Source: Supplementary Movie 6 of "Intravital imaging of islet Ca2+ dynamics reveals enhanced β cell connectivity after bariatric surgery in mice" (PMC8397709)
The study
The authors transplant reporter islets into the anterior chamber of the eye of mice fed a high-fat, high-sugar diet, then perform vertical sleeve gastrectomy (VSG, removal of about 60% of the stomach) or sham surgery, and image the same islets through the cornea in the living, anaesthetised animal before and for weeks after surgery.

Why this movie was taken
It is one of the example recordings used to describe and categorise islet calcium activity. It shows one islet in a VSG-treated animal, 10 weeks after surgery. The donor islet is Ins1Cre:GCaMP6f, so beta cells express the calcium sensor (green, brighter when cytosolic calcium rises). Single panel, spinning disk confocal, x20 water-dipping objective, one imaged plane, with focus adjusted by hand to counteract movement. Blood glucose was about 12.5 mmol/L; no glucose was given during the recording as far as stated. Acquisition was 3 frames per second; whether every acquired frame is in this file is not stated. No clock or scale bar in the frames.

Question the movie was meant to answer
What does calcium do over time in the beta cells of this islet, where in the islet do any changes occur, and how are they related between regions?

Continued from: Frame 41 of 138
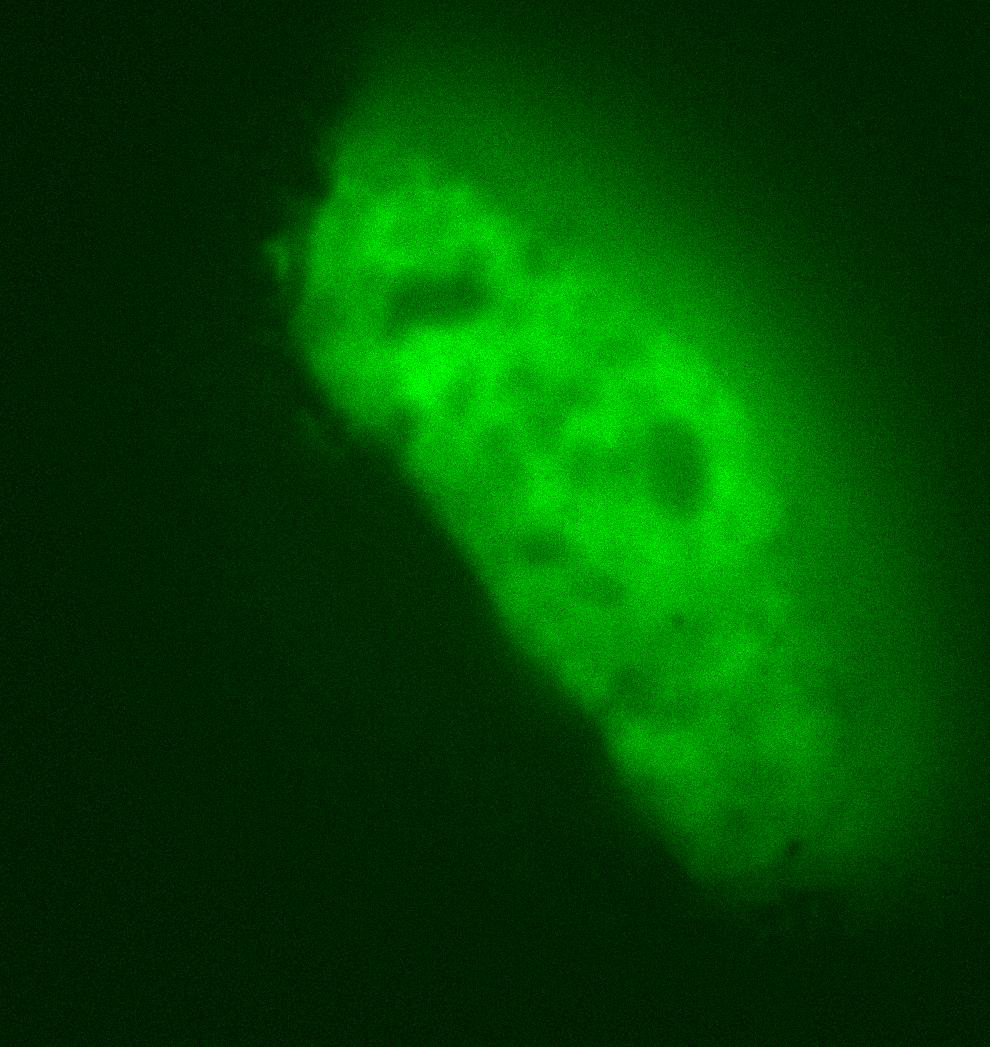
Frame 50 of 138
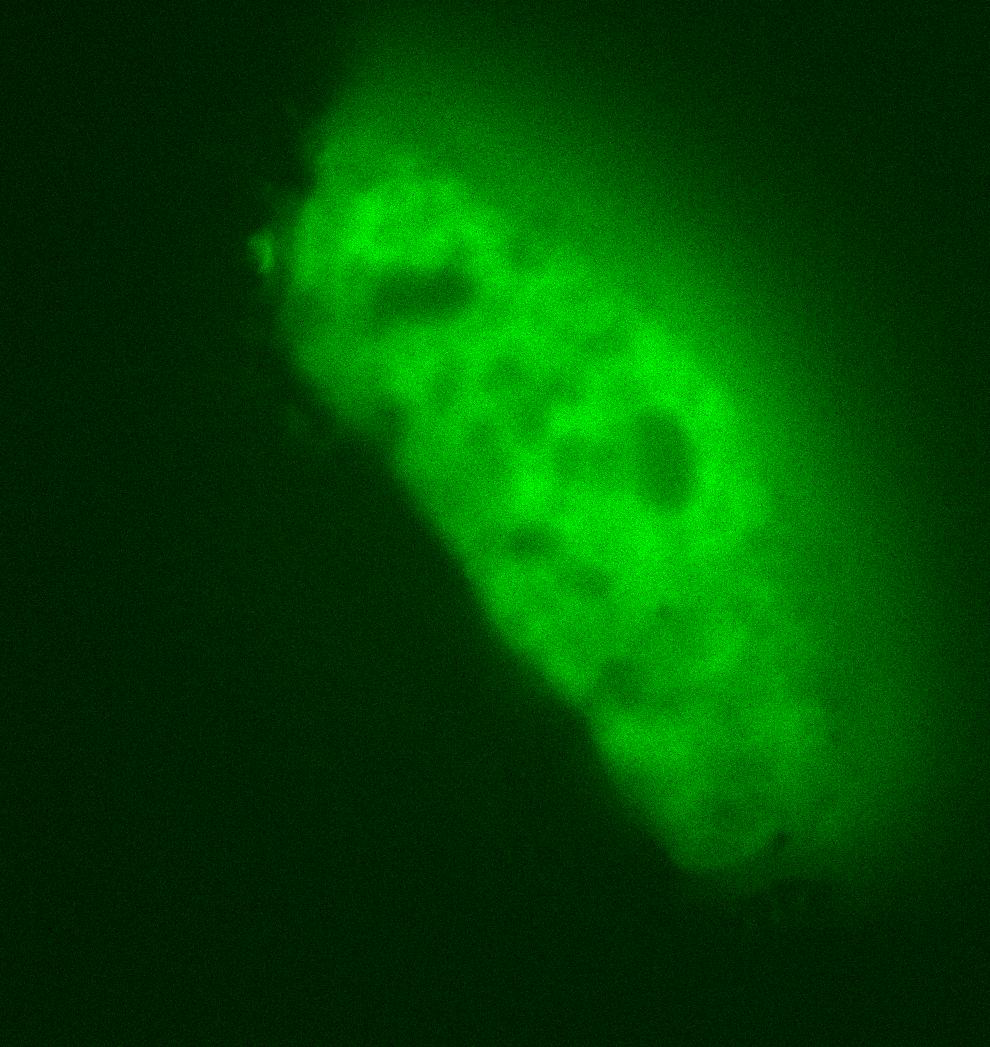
Beta cells beside and just below the upper cleft, along the islet's inner margin, have begun to lose calcium while the rest of the islet holds its plateau. GCaMP6f in this band is about 2.3 to 2.5 times the quiet level at frames 43 and 44, lower at 45 and 46, partly back at 47, and settles near 1.9 to 2.1 at frames 48 to 50. The pole above the cleft, the tissue around the large gap and the lower end stay at 2.2 to 2.5.

The islet moves most at frames 41 to 44, so the high values then may be exaggerated. The loss persists after the islet has settled, however, and is confined to one territory, which makes a real local recovery likely. These cells are probably firing less, so pumps outpace calcium entry while their neighbours stay depolarised. The partial return at frame 47 suggests they may first have hesitated between firing and silence. A local change of tissue layer cannot be fully excluded.

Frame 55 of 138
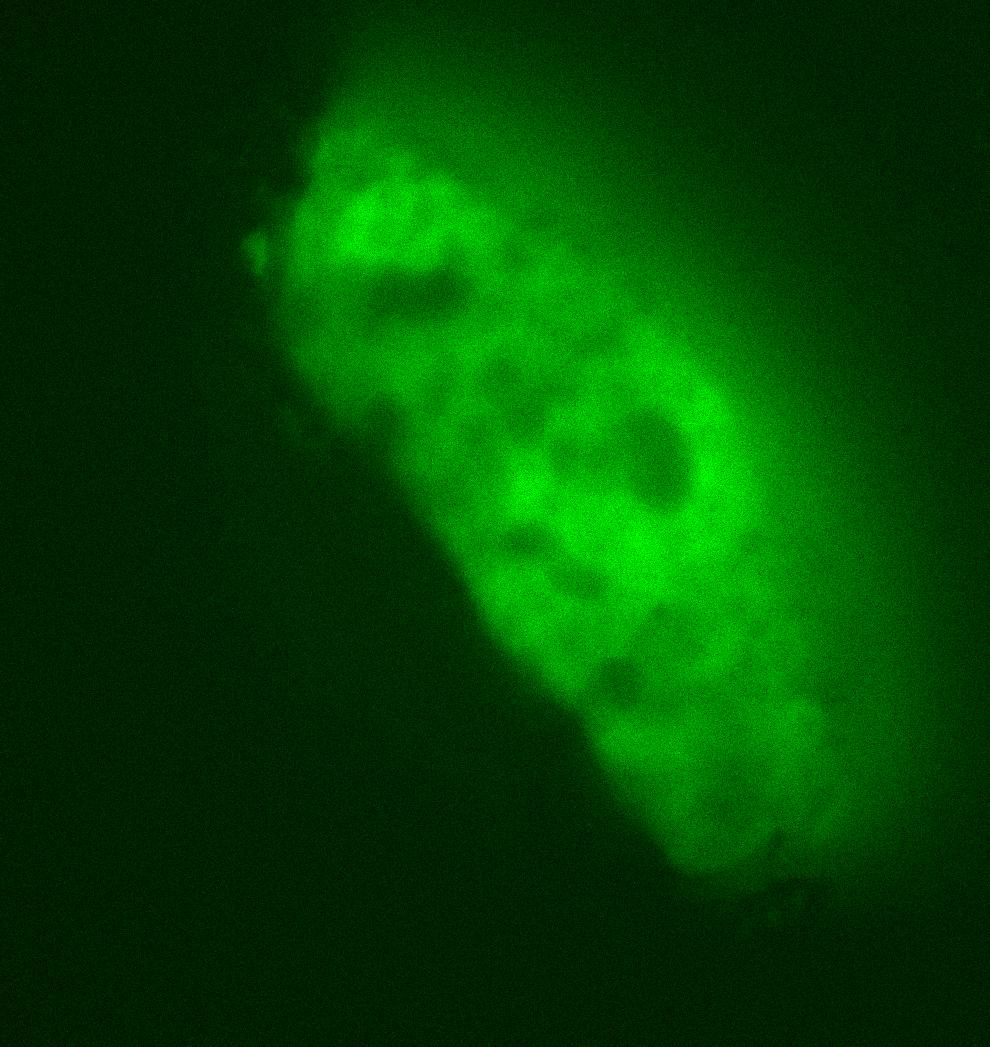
Recovery is deepening and widening: the beta cells between the upper cleft and the large gap are clearly losing calcium, while the pole above and the whole lower half stay high. GCaMP6f in the band below the cleft falls steadily to about 1.6 times the quiet level by frame 55, and from frame 54 the outer flank at the same level follows. The pole, the cells around the gap and the lower end remain at about 2.2 to 2.4. The steady fall over several frames confirms the local loss suspected at frame 50 and is unlike flicker, although the gap looks slightly wider and a small change of plane may add to it.

The decline is slower than the original upstroke, as expected if these cells are firing less while pumps clear calcium and the sensor lags. Recovery does not follow recruitment order: this band rose after the centre and before the pole, yet falls first. In mouse pancreas slices too, repolarisation often took a different route from depolarisation (PMC3855743). The pole, now cut off within this plane by lower-calcium cells, is probably sustaining some firing itself, coupled through another plane, or simply recovering later.

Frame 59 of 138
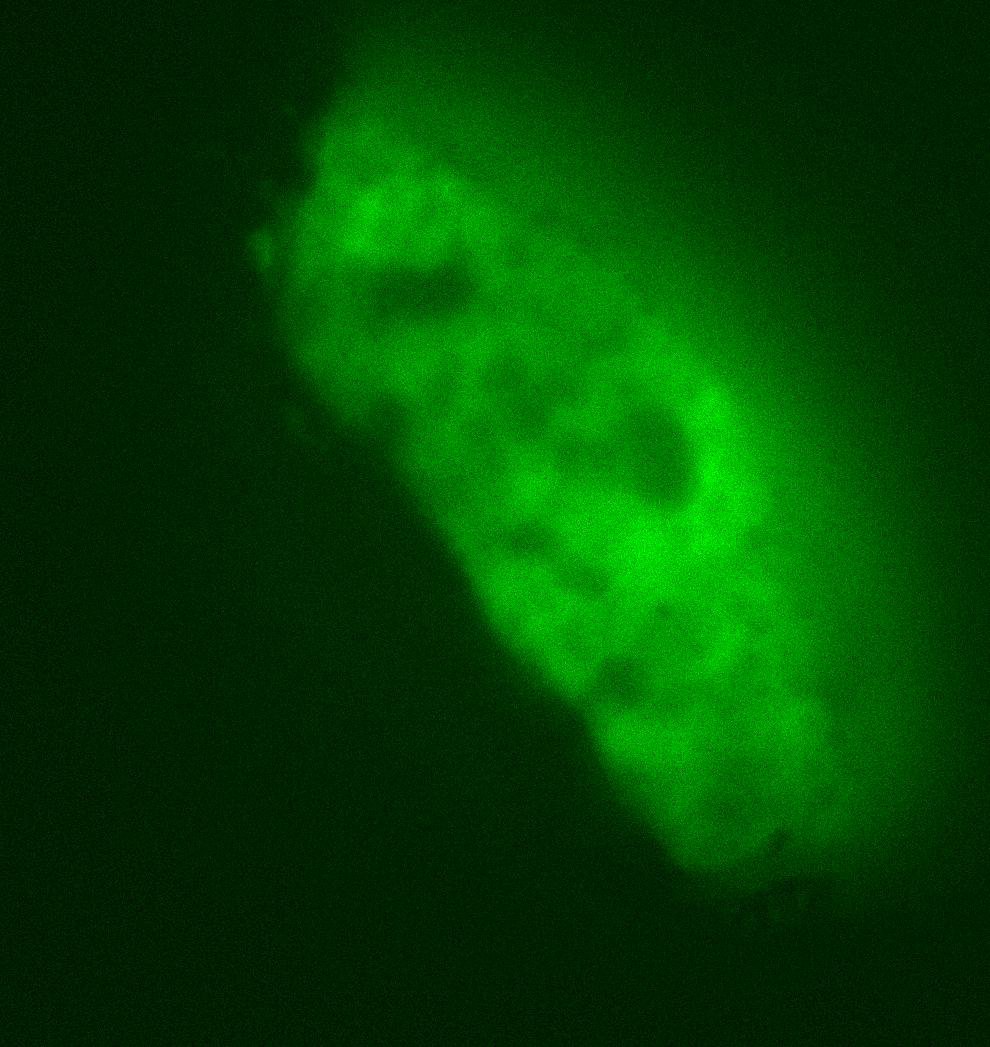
Calcium recovery is spreading in two directions: the beta cells of the upper pole are now falling, as are those on the inner side of the large gap, while the gap's outer flank and the whole lower half stay at plateau. From frame 55 to 59 GCaMP6f drops in the pole from about 2.4 to 2.0 times its quiet level and in the inner centre from about 2.1 to 1.7. The flank and the cells below the gap hold near 2.3 to 2.4, and the lower end is at its highest so far, about 2.5. The islet is therefore divided between a recovering upper half and a fully active lower half. Cleft and gap keep much the same outline, making a change of plane a weak explanation.

The pole's fall favours later recovery over independent sustained firing, two of the options left open at frame 55. As neighbours repolarise, they probably draw current through gap junctions and help end firing nearby, while pumps clear calcium. The lower half may resist because its cells are more excitable or because they support one another's firing.

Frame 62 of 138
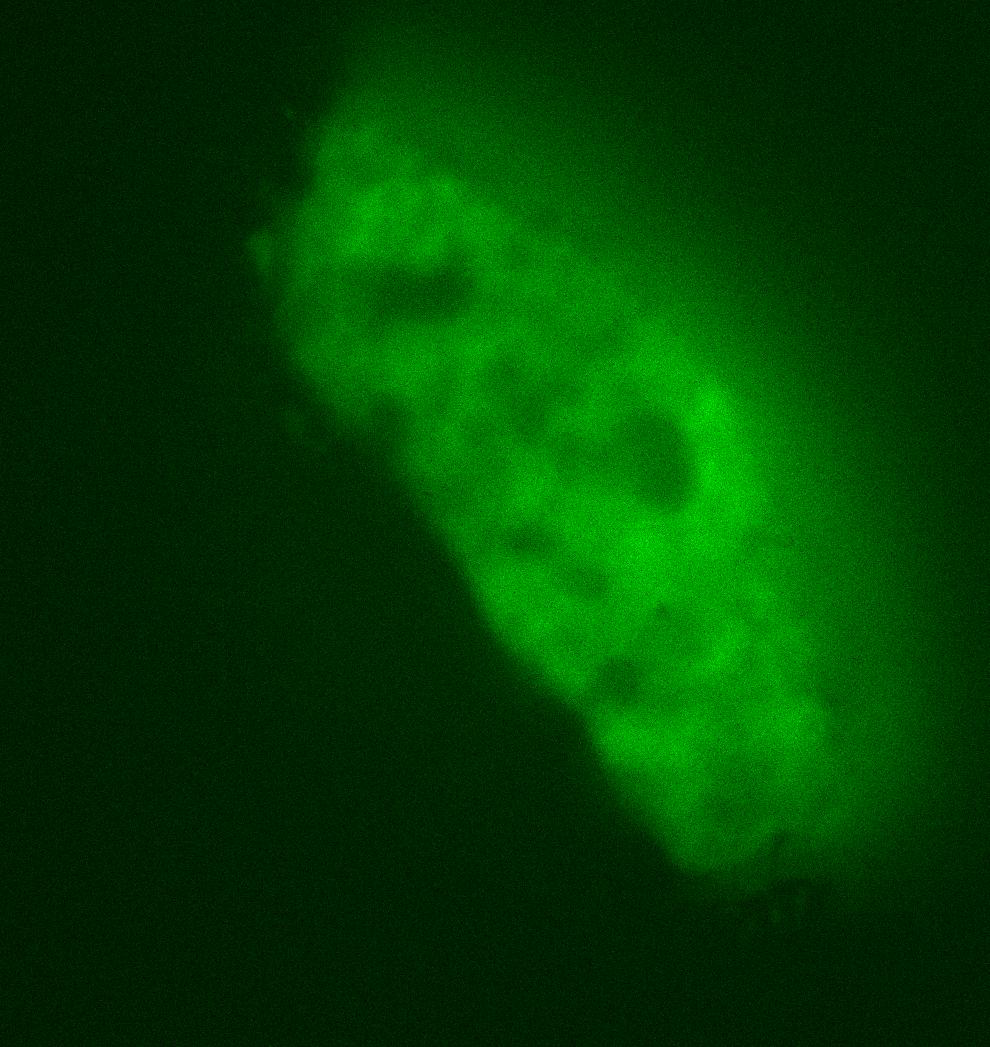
The recovery front has reached the beta cells around the large gap, leaving the lower end as the last region still at full calcium. From frame 59 to 62 GCaMP6f falls on the gap's outer flank and just below it from about 2.3 to 2.0 times the quiet level, and the pole drops further to about 1.7. The lower middle starts to give way, from about 2.4 to 2.1. The lower end and its tip stay at about 2.4 and 2.3. The gap and cleft keep their outlines, so loss of focus is an unlikely cause.

The gap's resistance at frame 59 was therefore a delay of a few frames, and silence is now advancing down the islet region by region. Each group probably stops firing as its own potassium currents build up and as silent neighbours drain current through gap junctions. Its voltage-gated channels then close and pumps clear the calcium. The lower end has lost almost nothing, so its cells keep firing after the rest have begun to recover.

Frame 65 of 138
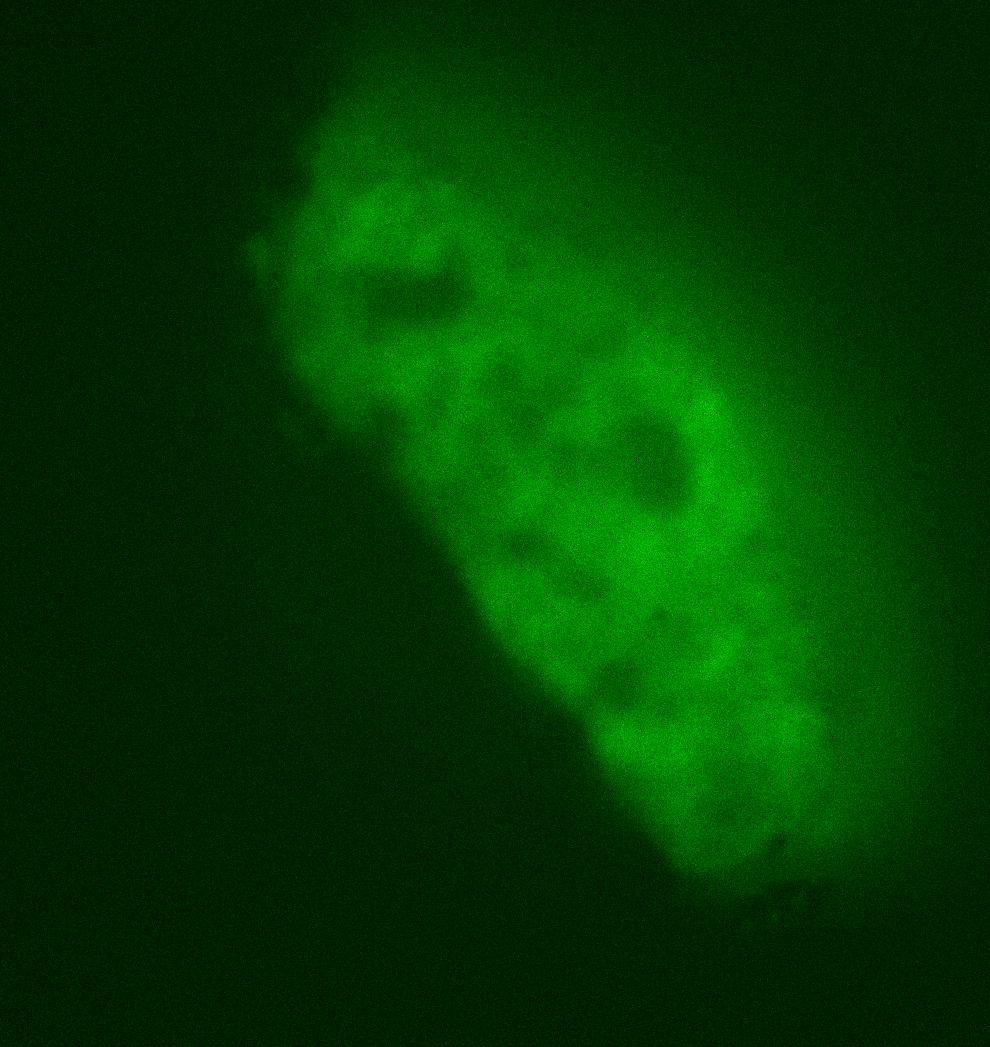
The islet's beta cells are unevenly recovered: the upper half is approaching its quiet level, the gap region is in mid-fall, and the lower end is only now starting down. From frame 62 to 65 GCaMP6f around and below the large gap drops from about 2.0 to 1.7 times its quiet level. The cells beside and below the cleft are at about 1.25 and the pole at about 1.4. The lower end loses less, from about 2.4 to 2.2, after holding its level through frame 63. No region rises clearly again, apart from flicker.

Probably most upper cells have stopped firing, leaving pumps to return calcium to the endoplasmic reticulum and out of the cell, with the sensor's own decay adding a lag. The elevation has lasted about fifty frames, some seventeen seconds if none were dropped. Because recovery passes between neighbouring regions in sequence, it looks like the staggered ending of one broadly shared event rather than independent regional activity.

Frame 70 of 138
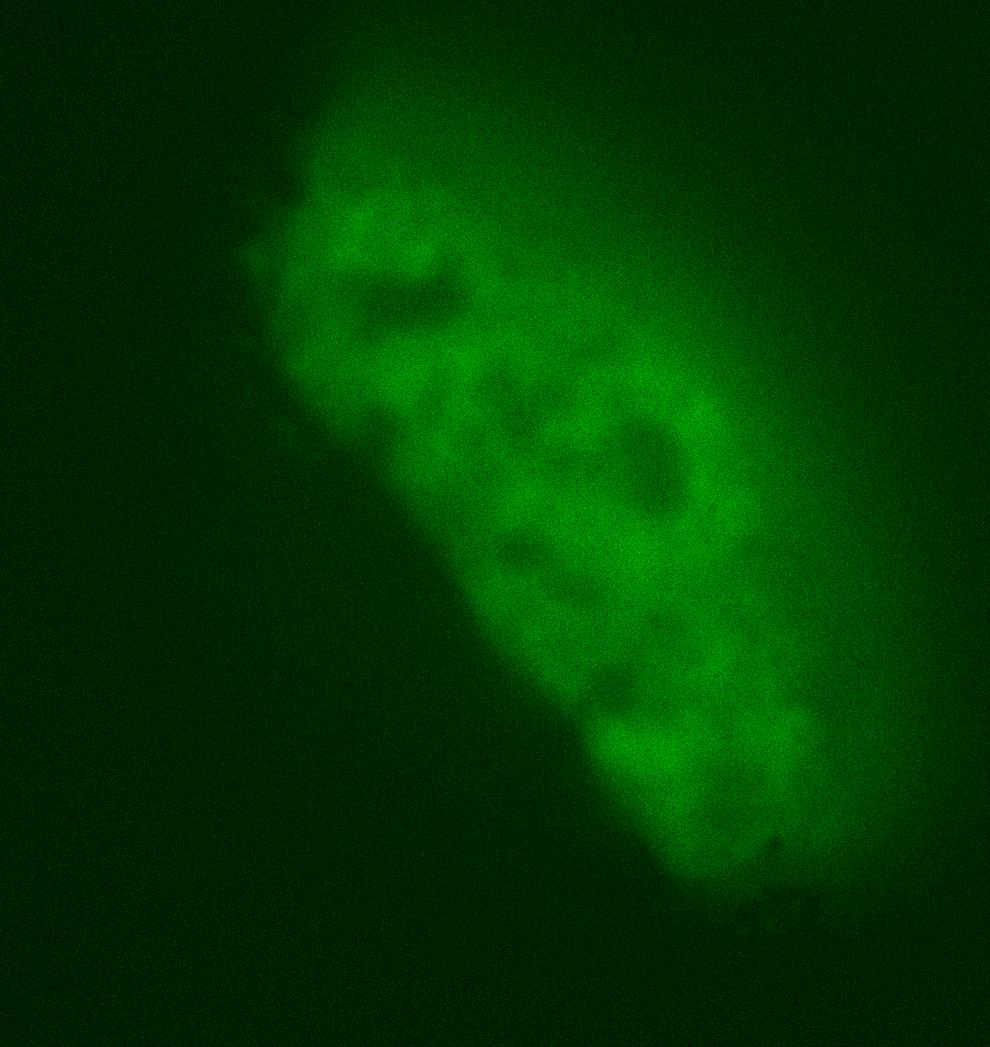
The lower end is now the last active part of the islet, and its beta cells are beginning their own fall while the upper half is in the slow tail of recovery. From frame 65 to 70 GCaMP6f around and below the large gap drops from about 1.7 to 1.4 times its quiet level. The pole and centre creep down to about 1.3. The cells just above the lower tip stay near their earlier level through frame 69, with some flicker, then drop clearly at frame 70, leaving the lower end at about 1.9. They are briefly among the brightest in the islet.

The upper regions slow down as expected when calcium entry has largely stopped and pumps work on an ever smaller excess. The lower end's late fall shows that its cells have good sensor signal and sustained a long response, rather than being poorly coupled or barely excitable. Its calcium has remained high roughly six seconds longer than in the band below the cleft, which gave way first.

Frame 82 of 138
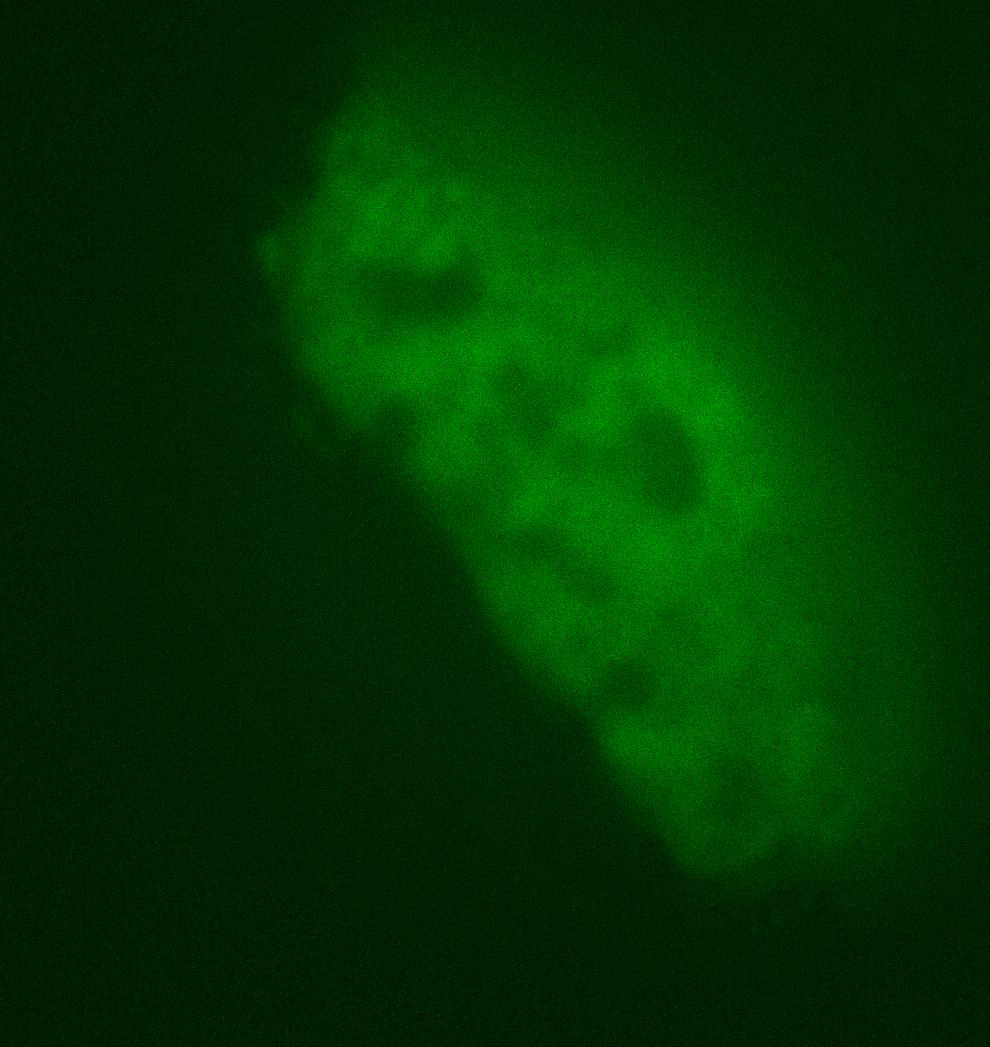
The last beta cells, those of the lower end, complete their recovery, and the islet enters a quiet interval between calcium events. GCaMP6f there falls steeply from about 1.9 times the quiet level at frame 70 to 1.5 at frame 74, then eases to about 1.3 by frame 82. The rest drifts down more gently, to about 1.1 in the upper half and 1.2 around the gap. The dark cleft below the centre becomes more continuous meanwhile, but a steep fall followed by a tail is the same course the other regions took earlier, so a change of plane is not needed to explain it.

Silence has thus passed from the inner margin below the upper cleft to the lower end in about seventeen frames, nearly six seconds, whereas the rise had engaged the whole islet in little more than one. Ending therefore depends more on each region's own state than starting does. Probably K-ATP and other potassium currents now hold the cells below firing threshold while pumps remove the last excess calcium, although glucose remains stimulatory.

